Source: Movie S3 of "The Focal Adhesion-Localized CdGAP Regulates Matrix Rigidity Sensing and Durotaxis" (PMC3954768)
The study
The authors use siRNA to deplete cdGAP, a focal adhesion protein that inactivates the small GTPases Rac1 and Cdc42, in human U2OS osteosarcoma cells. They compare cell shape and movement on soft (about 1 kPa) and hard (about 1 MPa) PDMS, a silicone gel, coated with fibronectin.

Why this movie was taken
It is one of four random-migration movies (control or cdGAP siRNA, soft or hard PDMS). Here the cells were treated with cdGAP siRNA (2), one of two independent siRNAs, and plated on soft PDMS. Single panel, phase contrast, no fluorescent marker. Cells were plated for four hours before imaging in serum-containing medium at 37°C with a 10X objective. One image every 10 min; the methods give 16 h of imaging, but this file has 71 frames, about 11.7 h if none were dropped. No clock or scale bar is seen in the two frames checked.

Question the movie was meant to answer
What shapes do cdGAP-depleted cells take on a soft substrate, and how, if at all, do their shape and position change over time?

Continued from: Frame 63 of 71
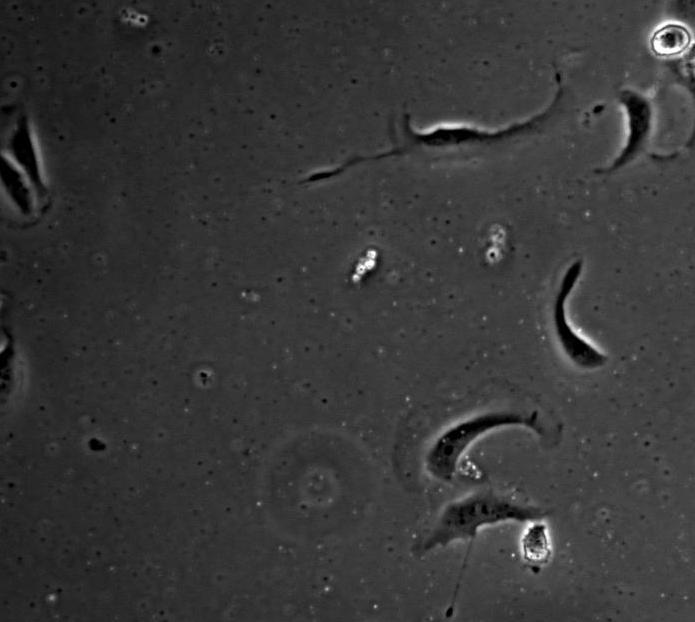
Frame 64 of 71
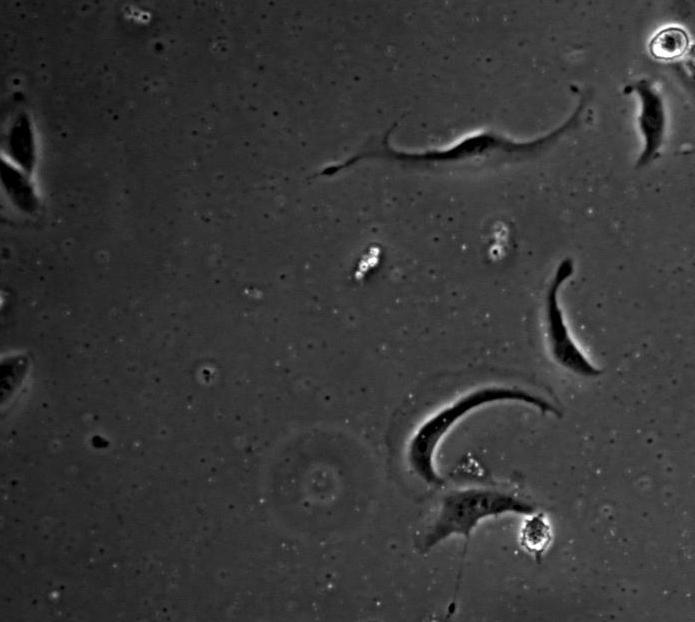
The newly arched lower cell converts its contraction into travel. Within 10 minutes its body shifts convex side first while the granules stay put, so the gap behind its smooth, phase-bright rear widens. The body gains on the faint edge of its lamella, and the curled, spread end narrows into a horn; probably myosin II is drawing the rear into ground already gained by Rac-driven protrusion. Its other horn ends beside the flat cell below, where contact is possible.

The lower daughter keeps advancing convex side first. Its lower end tapers while its upper end swells slightly, so competition between fronts did not stop it.

The upper daughter shortens and straightens, and the neighbour's arm is largely withdrawn. A bead now at its upper horn is probably most of the shed tip, pulled in by an unseen link; I was probably wrong that the pull had weakened.

The long-tailed crescent's swollen tail slips forward, while its body bulges into its concave rear.

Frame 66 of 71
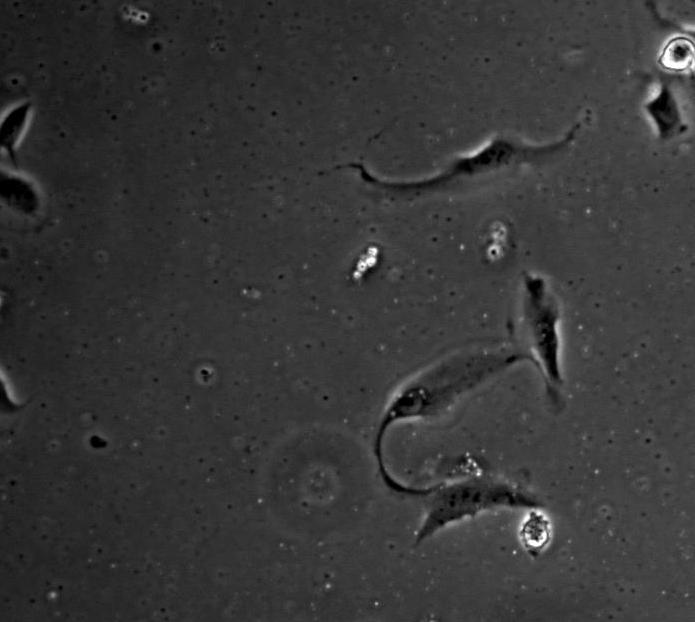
The lower cell keeps advancing for 10 minutes as a longer arch, then trades its crescent for a lopsided shape. One arm broadens into a thin sheet reaching the lower daughter and partly filling the concavity; its tip bends at the contact and runs on beside the daughter to a small foot on the gel. The other arm narrows into a curved tail still ending at the flat cell. Probably Rac-driven spreading dominates one half while adhesions, to gel or neighbour, hold both ends.

The lower daughter closes on that sheet without recoiling, straightening into a spindle that widens behind a faint lamella, again weakening contact-induced retraction.

The flat cell loses its beaded tail. The bead edges inward first, then bead and strand vanish in the last 10 minutes as the margin becomes smoothly concave, fitting anchor failure and recoil, though rupture is possible. The long-tailed crescent likewise pulls in its swollen tip, leaving thin strands, probably retraction fibres.

The upper daughter becomes a compact diamond. Its bead stands apart again at 10 minutes and is no longer seen there at 20, so whether it was drawn in or lost is unclear.

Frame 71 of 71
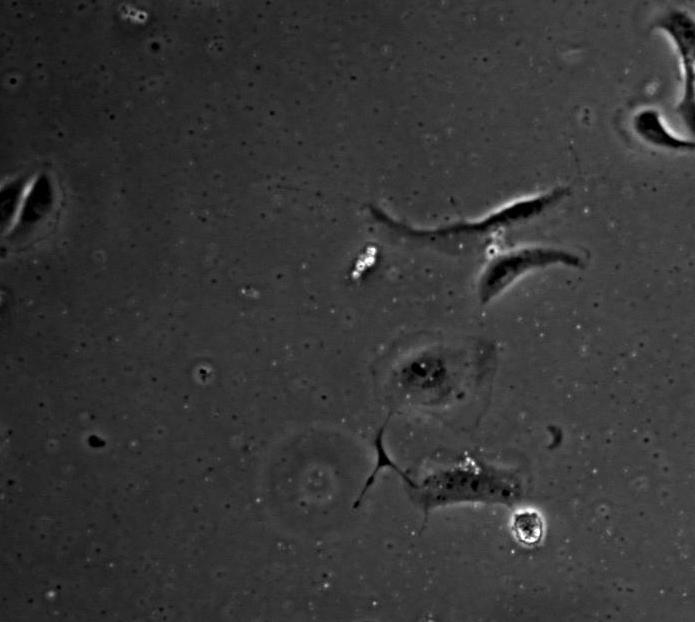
The lower daughter breaks away by turning its crescent. Over 20 minutes its front swings away from the lower cell's sheet, though its trailing end still overlaps it. This last link parts by the end, and the daughter finishes convex side first, facing the long-tailed crescent's advancing front. The turn followed contact, so neighbour-guided steering remains possible.

The lower cell gives up its far foothold. The end of its arm, which had run on past the daughter, is stretched into a thin strand with a swollen foot as the sheet draws back. The strand vanishes by 40 minutes and the foot stays behind, probably a fragment left when the strand broke before its adhesions released. The cell then spreads into its concavity and ends as a thin disc around its nucleus. Its tail is drawn into a three-armed node linking body, flat cell and a foot on the gel, suggesting balanced tension and adhesion to both.

The long-tailed crescent draws in its horns, leaving faint retraction fibres, while the upper daughter regains a crescent beside its neighbour. These cells thus return repeatedly to crescents, which migrate but readily turn or dissolve.

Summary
U2OS cells move by coupling actin-driven protrusion, probably Rac-dependent, to integrin adhesion and myosin II contraction. Phase contrast shows the resulting shapes, not these activities. From the first frame, polarized cells trail long, beaded processes. Most seem to be tails held by adhesions as the body leaves, although some form as a cell stretches between two opposing ends. Over the first 3 h, cells repeatedly exchange fronts and rears. One upper-left cell forms a crescent by about 3.5 h and keeps gliding convex side first to the end, with slipping, swollen tail tips and one broad turn after about 9.3 h. The lower cell turns its concave rear into its front between 5.3 and 6 h. The central cell rounds at about 6.8 h and has divided by 7.3 h. Its daughters respread as facing crescents, migrate and lose their last link by about 9.3 h. The lower cell stays spread from 8.2 to 10.2 h, arches within 10 minutes, travels, and is a thin disc again at 11.7 h. Crescent polarity is therefore recurrent and reversible, probably reflecting shifting balances among protrusion, contraction and adhesion.

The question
The movie answers this partly. It shows shape and movement clearly: cells treated with cdGAP siRNA on soft gel repeatedly form crescents with a convex front and a smooth, concave rear (frames 7, 22–41, 58–71). They also become spindles (frame 15), pointed forms and discs (frames 50, 62, 71). Crescents move convex side first. One persists for about 8 h, whereas others turn, reverse or flatten within 10–60 minutes. Cells are not locked in place or in one shape.

The movie cannot show that cdGAP loss or softness causes this. Control cells on soft gel (Movie S1) also glide convex side first as crescents with trailing tips, in two examples for about 80–100 minutes, beside many discs and spindles; depleted cells on hard gel (Movie S4) form crescents too. So the shape itself is not specific to depletion or softness. Whether depletion makes it commoner or longer-lived needs counts and tracks from all four conditions and the second siRNA. Few cells are visible, and knockdown is not shown.

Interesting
1. The daughters respread with concave edges facing each other and move apart (frames 45–56). Division may set their first polarity axis. I am confident of the shapes, but one clear division makes the rule uncertain; in one control division on soft gel (Movie S1) the daughters still lay side by side about 2.8 h after cleavage. Many divisions could be filmed with Rac and myosin reporters, comparing control with knockdown.

2. Cells often meet without recoiling (frames 18, 58, 66), and links can persist between them. Contact repulsion may be weak, although the lower daughter turned away after contact (frames 66–71). My confidence is moderate. Collisions could be scored against controls, with cadherin imaged or blocked.

3. Retreating cells leave swollen tips, including the foot detached from the lower cell's arm (frames 67–71). Adhesions may outlast the strand, so that the cell tears before it releases. Detachment is fairly sure; the mechanism is a guess, since another shed tip was later carried along. Membrane and paxillin labels with traction imaging could test it, as could mild myosin inhibition.

